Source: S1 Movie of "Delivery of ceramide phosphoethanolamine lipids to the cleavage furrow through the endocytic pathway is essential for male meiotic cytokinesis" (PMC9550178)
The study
The authors study ceramide phosphoethanolamine (CPE), the Drosophila structural analogue of sphingomyelin, and its role in cell division, mainly in the male germ line. They use cpes null mutants, which lack the enzyme that makes CPE; mutant males were already known to be sterile.

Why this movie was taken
It looks at a different cell type from the germ line, neuroblasts dividing asymmetrically by mitosis in the live third-instar larval brain. Two panels are shown side by side: left, labelled "Control tGPH"; right, labelled "cpes tGPH" (mutant). Green in both is tGPH, the GFP-tagged PH domain of Steppke (Step) expressed from the alpha-Tubulin 84B promoter, a reporter that binds PI(3,4,5)P3 at the plasma membrane. There is no separate DNA or spindle marker. Each panel appears to be a 3D rendering inside a box outline. White arrows were added by the authors to point at cells or membranes of interest. A scale bar and a clock are printed very small and cannot be read reliably; the frame interval for this movie is not stated.

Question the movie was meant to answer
How do neuroblasts behave over time in control and cpes mutant brains, and where is the reporter signal as they do so?

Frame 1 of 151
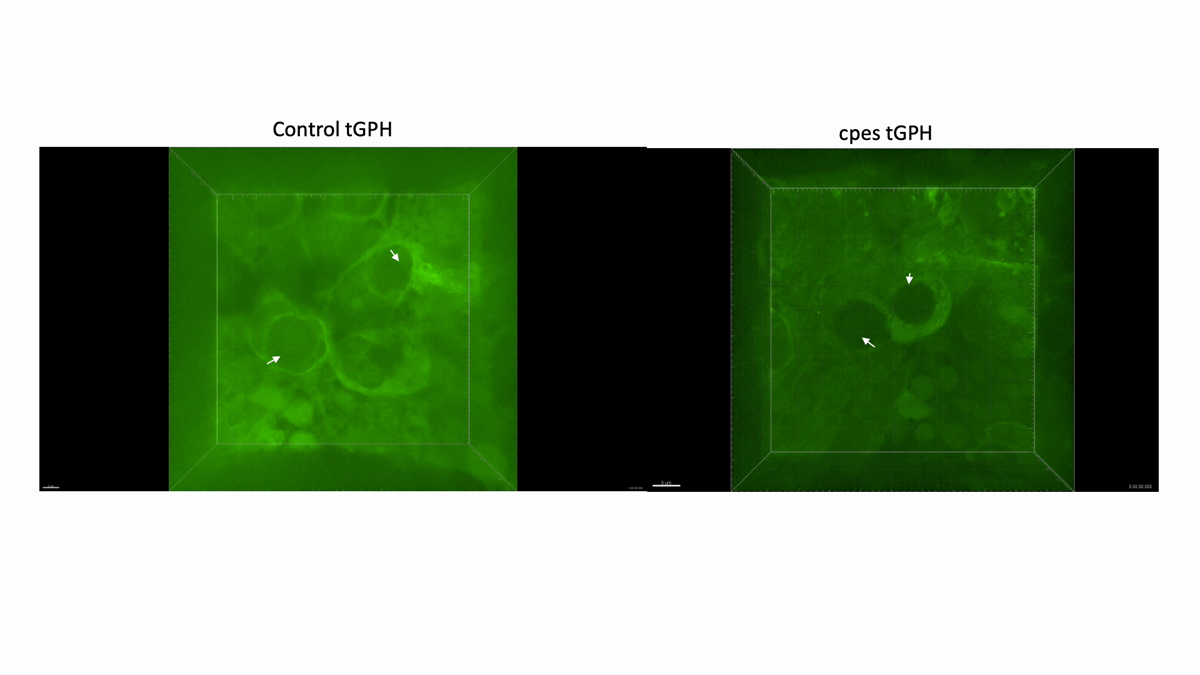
The cells on show are neuroblasts, the large stem cells of the fly larval brain. Normally a neuroblast rounds up in mitosis, sets up apical-basal polarity, and places its spindle and contractile ring so that it renews itself and buds off a small ganglion mother cell. Membrane lipids contribute: PI(3,4,5)P3 is a minor signalling lipid that recruits PH-domain proteins, while CPE is a bulk sphingolipid. The movie asks whether losing CPE changes where PI(3,4,5)P3 sits, and whether division still completes. tGPH reports this by its balance between plasma membrane and cytoplasm.

In the control, tGPH already outlines several large cells, including a continuous rim around the rounded cell at the lower arrow, consistent with PI(3,4,5)P3 at the cortex. In the cpes brain, one arrowed cell has a crescent of cytoplasmic tGPH around a dark, round centre, probably its nucleus, with no sharp rim; its arrowed neighbour is almost dark with little outline. The small, filled cells nearby in both brains are probably progeny. No furrow is evident, so the arrowed cells are probably in interphase or early mitosis, though without a DNA marker the stage is uncertain. The cpes panel is dimmer overall, so membrane-to-cytoplasm contrast within each cell is the fairer comparison.

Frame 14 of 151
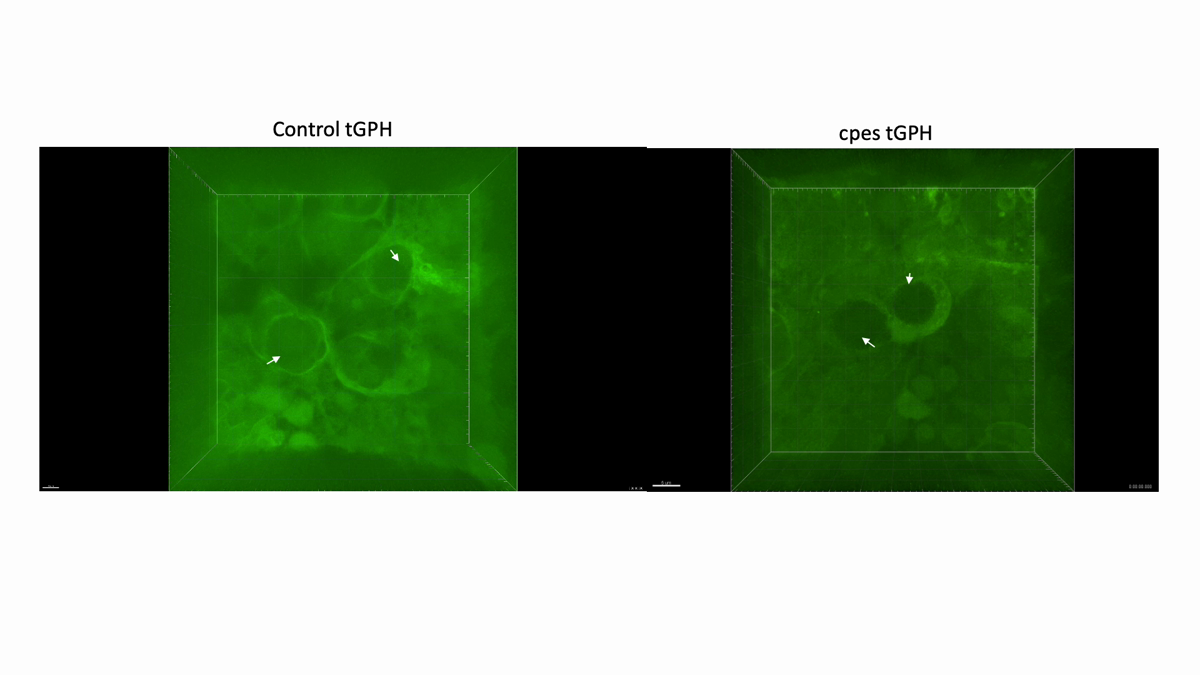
Neither brain reveals how its neuroblasts behave over this interval, because both recordings are held at their opening moment. The arrowed control cells keep every outline, with no elongation, furrow or polar build-up of tGPH, but this stillness is not evidence that PI(3,4,5)P3 is steady. The control tissue dims in one uniform step at the end, with membranes and cytoplasm together and the cells unchanged in shape, so this is a display change rather than bleaching or loss of the lipid. The cpes cells, including the cytoplasmic crescent around the dark centre, are likewise unchanged, which says nothing about arrest.

The ring in the lower arrowed control cell may not be plasma membrane all the way round. On the side facing the large neighbour it is sharp, as expected of cortex. On the opposite side a fainter contour lies outside it, so there the ring could be the boundary of an internal compartment, perhaps the nucleus or spindle region, with cytoplasm between it and the cell surface. Two overlapping cells could look similar, and a later furrow would show which contour is the cortex.

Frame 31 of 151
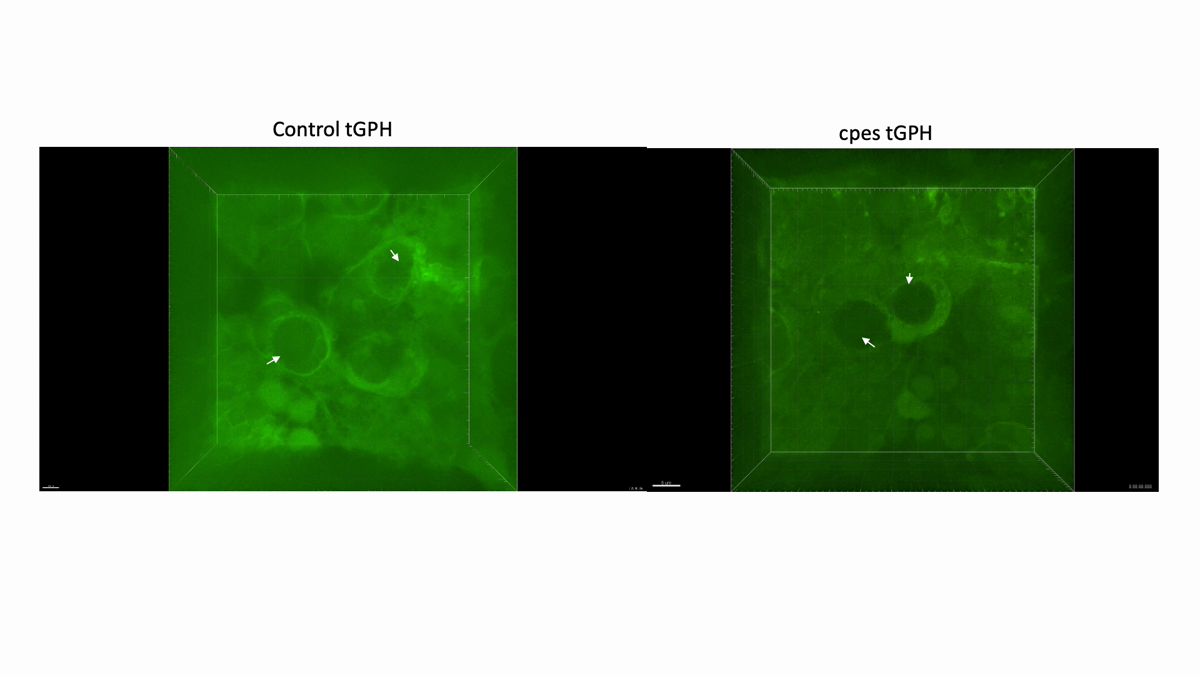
The control neuroblasts still show no division. The lower arrowed cell keeps a closed, circular tGPH ring of about the same size, with no elongation, furrow or one-sided enrichment.

Its large unarrowed neighbour changes most. The sharp tGPH edge where it met the arrowed cell fades, leaving a broader, softer cytoplasmic crescent around a dark centre. This could mean that PI(3,4,5)P3 is falling or that the cells are separating. However, the small filled cells below become more distinct and the upper arrowed cell's outline shifts over the same interval, so the tissue has more likely drifted in depth, exposing a different level of each cell. The ring now stands apart from the neighbour's edge, so it is not simply their shared membrane, but whether it is cortex or nuclear boundary remains open.

In the cpes brain nothing moves, not even the surrounding granules. That panel is a held image while the control plays, so its stillness is not evidence of mitotic arrest.

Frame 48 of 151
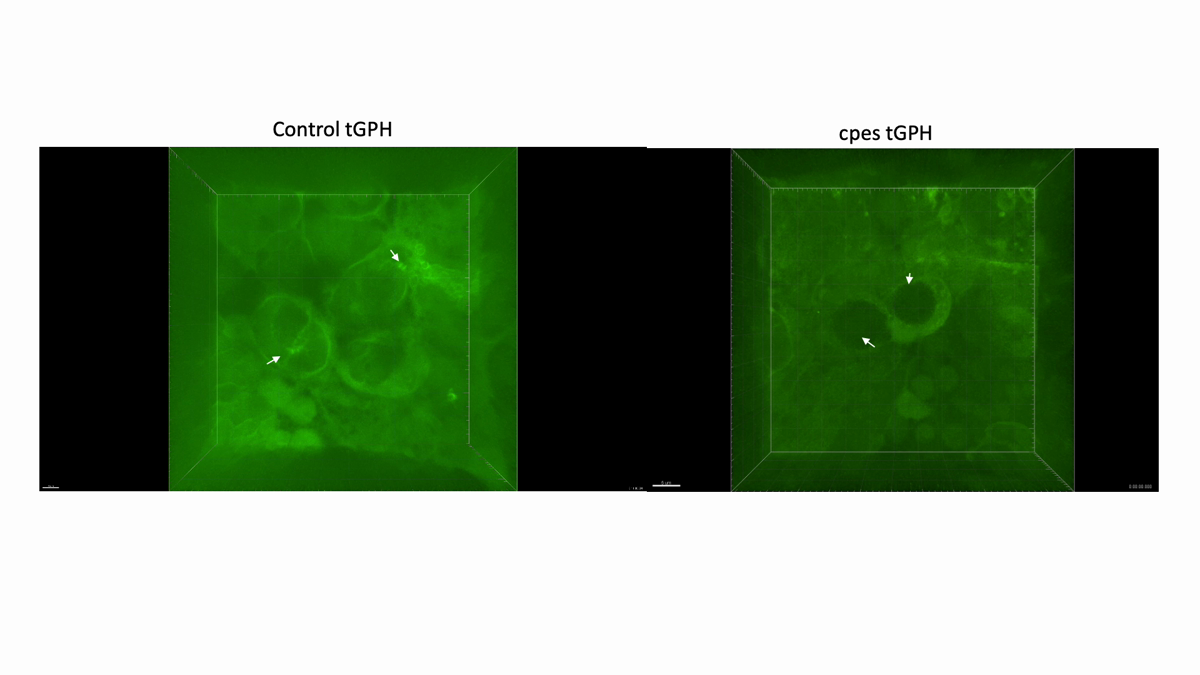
Both arrowed control neuroblasts now divide. In the lower one, the dark interior and then the cell outline lengthen, two dark zones separate, and the cell pinches, with a membrane partition crossing it. This fits anaphase elongation followed by a contractile ring pulling the cortex inward. The lobe nearer the large neighbour looks smaller, as expected of a ganglion mother cell, though the tilted view makes size uncertain.

tGPH gathers in bright patches and loops between the lobes, then draws toward the arrow. PI(3,4,5)P3 is probably enriched at the cleavage membrane, but bunched membrane would also brighten it; in other neuroblasts, membrane domains flow toward the emerging furrow in anaphase (PMC8174105). Elongation alone cannot tell cortex from nuclear boundary, because the neuroblast nuclear envelope persists in mitosis and lengthens with the cell (PMC8491657). The outer contour now encloses the larger lobe, so it is probably that side's cortex, with the dark zones as nuclear or spindle territory.

In the upper cell the dark interior loses its round edge, re-forms in the larger part of the cell, and leaves a small cap under the arrow. A spotted tGPH band appears between cap and body and shortens toward the arrow. This looks like a second asymmetric furrow, although the bright processes alongside blur its edge.

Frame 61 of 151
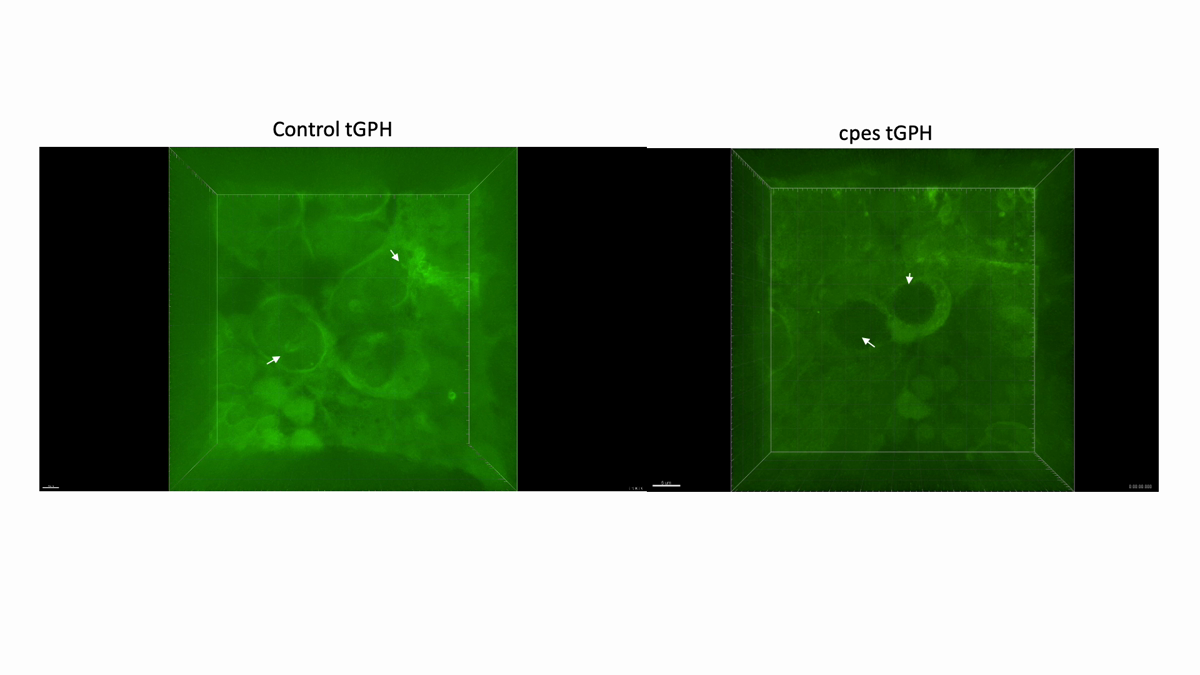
Both control furrows now appear to close, and their tGPH enrichment is lost. In the lower neuroblast, the bright patches narrow to one short streak near the arrow, then fade within a few timepoints to a faint line. The two lobes remain on either side of that line, and a shallow notch still marks where they meet, so nothing shows the furrow regressing. The rounder overall outline fits daughters pressing together after ingression. PI(3,4,5)P3 enrichment was probably transient, with the lipid converted or membrane remodelled as the furrow matured, though spreading of folded membrane or rotation of the partition could also dim it.

In the upper neuroblast, the tGPH band has collapsed to a compact pair of spots at the arrow, between the shrinking cap and the large body. The spots are brightest early in this interval and nearly gone by its end. This fits a closing ring leaving a short-lived, midbody-like remnant, but without a midbody marker that is a guess, and abscission is not shown in either cell.

The large body's interior gradually loses contrast with its cytoplasm, which could reflect nuclear remodelling at mitotic exit or a small depth shift. The cpes panel is still held, so it offers no comparison yet.

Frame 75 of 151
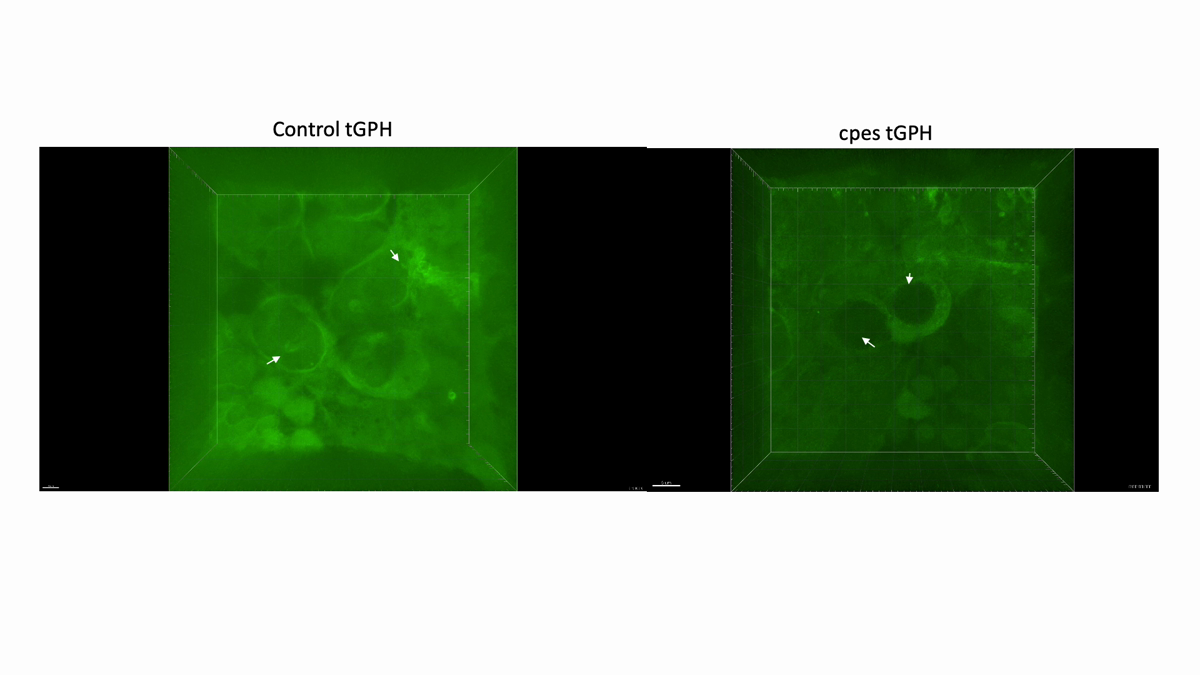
Neither brain shows a neuroblast advancing through division over this interval. In the control, the lower arrowed cell keeps its two lobes and faint internal line, and the upper arrowed cell keeps its rounded body with almost no tGPH left at the arrow. Complete stillness straight after rapid remodelling means that the control recording has reached its end, not that the cells have settled, so it cannot show whether the daughters separate.

The cpes neuroblasts also remain as they were: one has cytoplasmic tGPH around a sharply bounded dark centre, and its arrowed neighbour is still dark with only a faint oval edge. The panel's uniform dimming at the end is a display step, with no cell changing shape. The sharp centre could be a nucleus, but neuroblasts keep a nuclear envelope through mitosis (PMC8491657), so it does not fix the stage. No furrow or cortical tGPH enrichment has formed, but this is simply the starting state of the mutant recording, so it reveals no division defect.

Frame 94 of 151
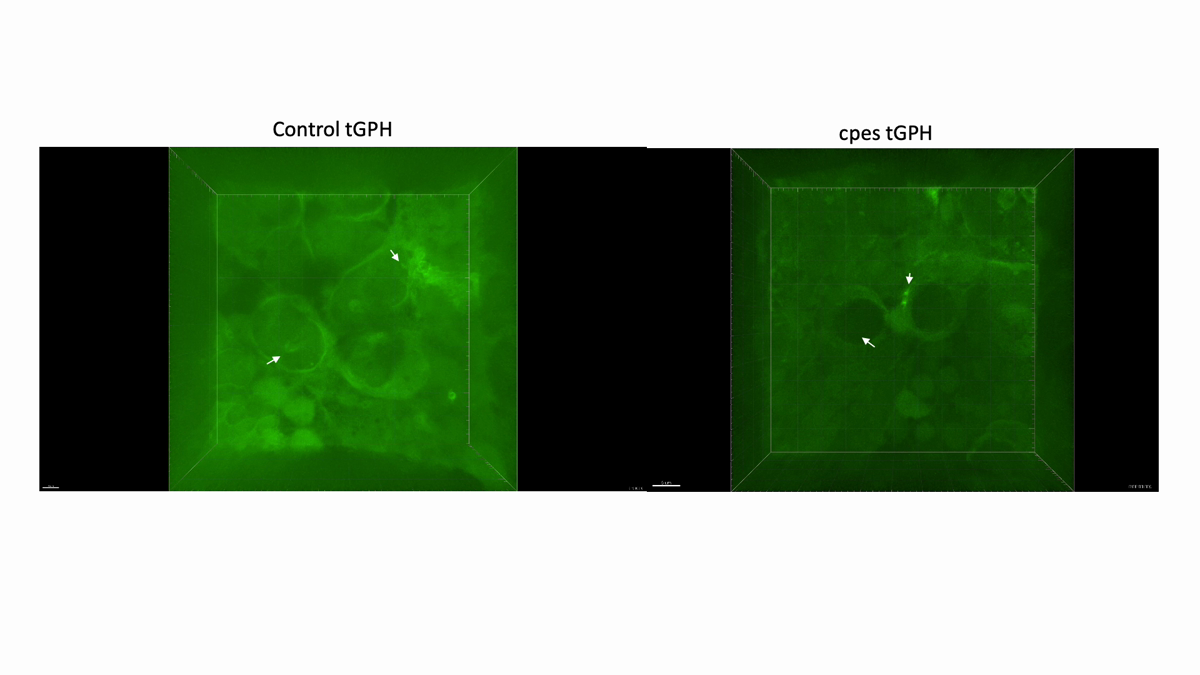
The cpes recording is now advancing, and the upper arrowed neuroblast probably divides asymmetrically. Its round dark interior first stretches into a pear pointing toward the arrowed neighbour, as in anaphase elongation. It then rounds up again on the far side, leaving a small dark lobe between the arrow and that neighbour. tGPH collects in two spots at the neck between lobe and body, and these approach each other, from about half the body's diameter apart to about a fifth. Two converging spots are what a closing contractile ring looks like in cross-section, so a furrow assembles and ingresses without CPE.

PI(3,4,5)P3 is probably enriched there, although bunched membrane would also brighten it. In other neuroblasts, membrane domains flow toward the emerging furrow in anaphase (PMC8174105).

The cytoplasmic crescent thins as the body moves, leaving a filled wedge beside the lower cell. The wedge was already part of the crescent's base before elongation, so it is not the new daughter; it may be an older progeny cell or cytoplasm. The lower arrowed neuroblast stays dark and oval. The control remains frozen, its recording having ended.

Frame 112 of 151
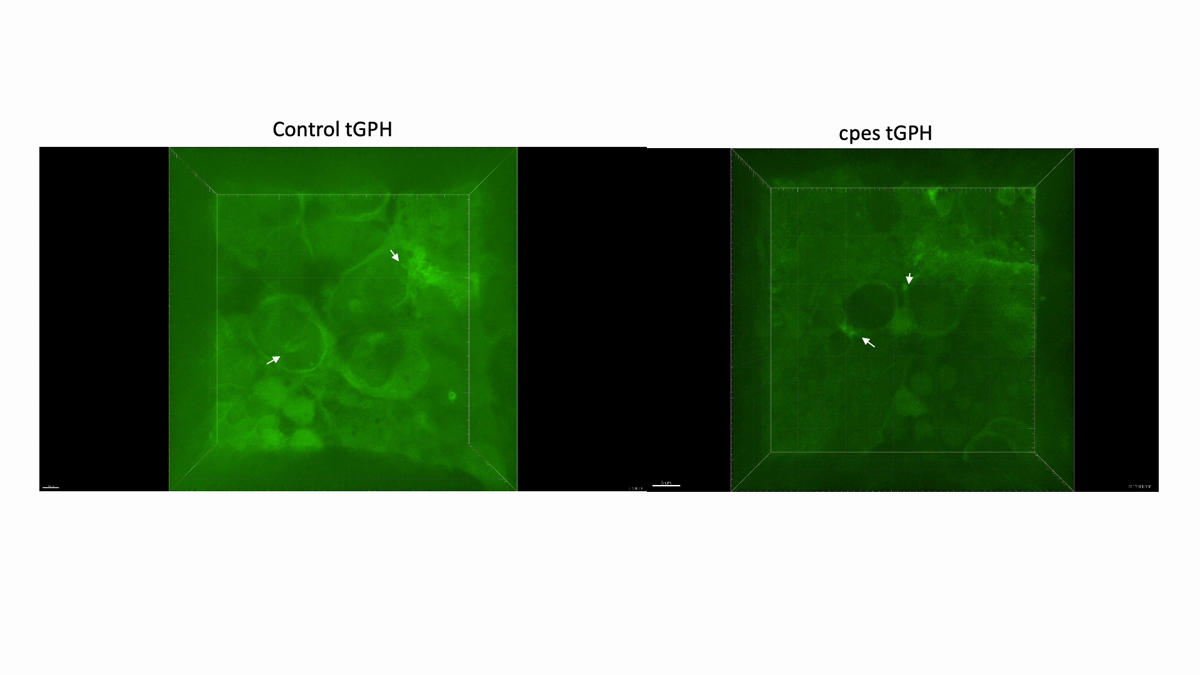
The lower arrowed cpes neuroblast now divides asymmetrically as well. Its dark oval stretches away from the neighbour into a pear, and a faintly rimmed lobe about half the body's diameter forms near the arrow, as expected of a ganglion mother cell. tGPH then brightens on both sides of the neck, and the two spots move together, from nearly half the body's diameter apart to less than a fifth. This is a furrow ingressing around the whole neck, with PI(3,4,5)P3 probably enriched there even without CPE; bunched membrane could add to the brightness.

In the upper neuroblast, the two spots come together into a short streak and then fade, completing the same sequence one division earlier. Its interior meanwhile fills gradually with diffuse tGPH, from darker than the surrounding tissue to slightly brighter. Reporter may re-enter a nuclear or spindle territory at mitotic exit, but the lower cell darkens slightly over the same period, so a depth shift could contribute. The filled wedge between the two cells does not change with either furrow. The control remains frozen.

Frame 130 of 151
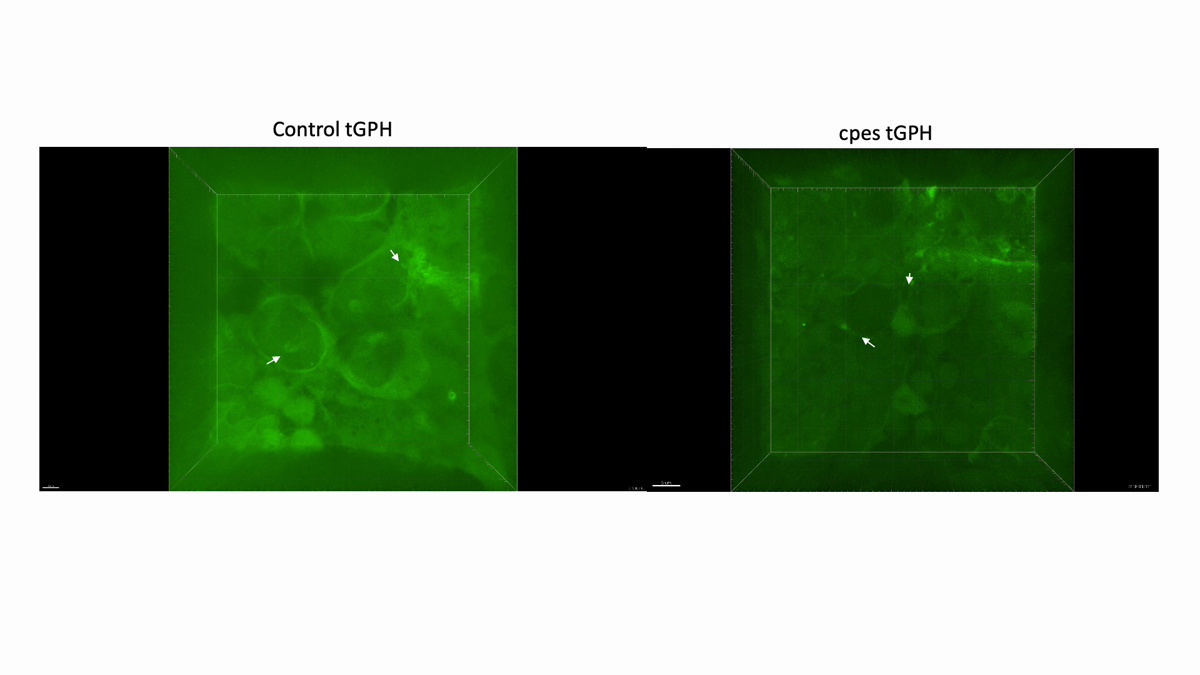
The lower arrowed cpes neuroblast brings its furrow to closure at this resolution. The two tGPH spots flanking the neck continue to converge and merge into one, so the ring has narrowed to a point. The merged patch then loses more than half its area, while its centre stays about as bright, leaving a compact spot with a short tail near the arrow. Shrinking without dimming fits a closed ring that leaves a midbody-like remnant, with the surrounding PI(3,4,5)P3-rich membrane removed or smoothed out. Without a midbody marker this is a guess, and abscission is not shown.

The small lobe loses its visible rim but remains as a dark patch beside the spot, so the daughter has not been reabsorbed. The large body loses its crisp edge and becomes less dark, as expected if the mitotic cortex relaxes, although drift in depth could contribute, since a new curved membrane also comes into view at its far side.

The upper arrowed neuroblast keeps a faint rim and a filled interior, with no new furrow. The neighbouring wedge stays bright and compact, so general bleaching does not explain the changes below. The control remains frozen.

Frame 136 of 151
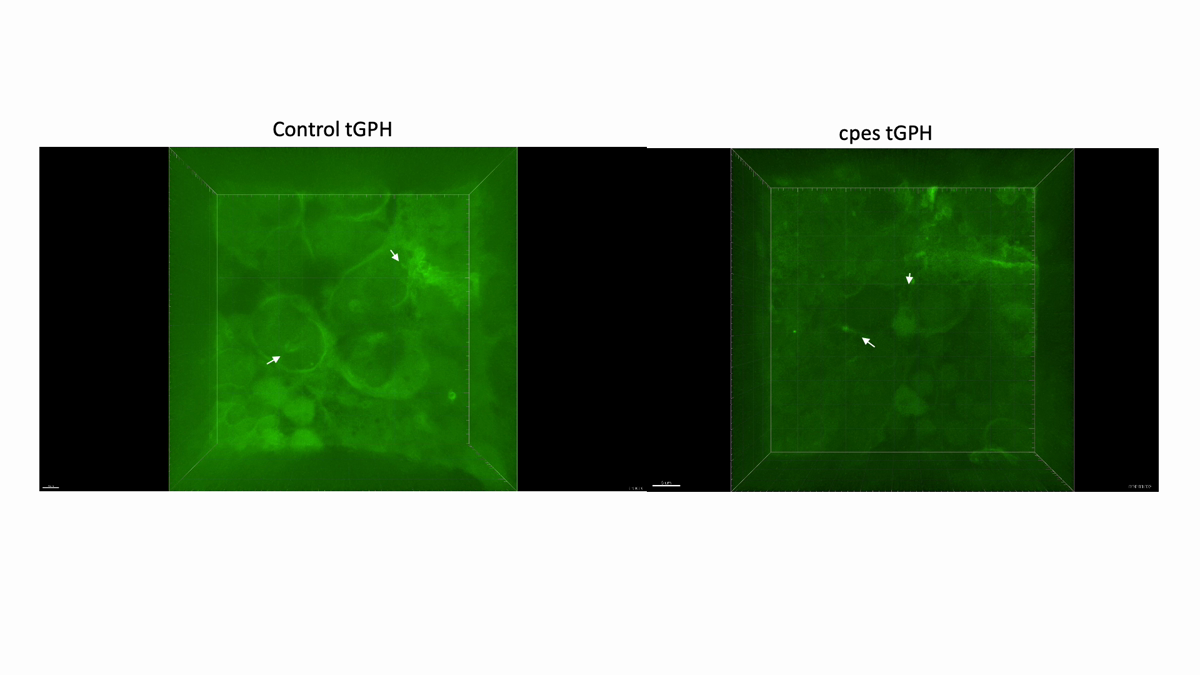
The lower arrowed cpes neuroblast keeps a compact tGPH spot where its lobe and body met, with no new round of furrowing. The spot neither spreads nor fades, and a thin tail running from it along the edge of the dark body becomes slightly clearer. The small lobe is still faintly visible beside it. After the furrow's rapid closure, this steadier phase fits a late division site, where PI(3,4,5)P3 or folded membrane lingers at a midbody-like remnant and the tail is the new boundary seen edge-on. A membrane process from a neighbouring cell could look similar, and abscission is not visible.

The separate bright speck farther out moves away from this site, so it is probably an unrelated vesicle or piece of debris rather than part of the furrow.

The upper arrowed neuroblast retains its faint rim, and the adjoining wedge stays filled though slightly softer, probably from a small depth shift. The control remains frozen.

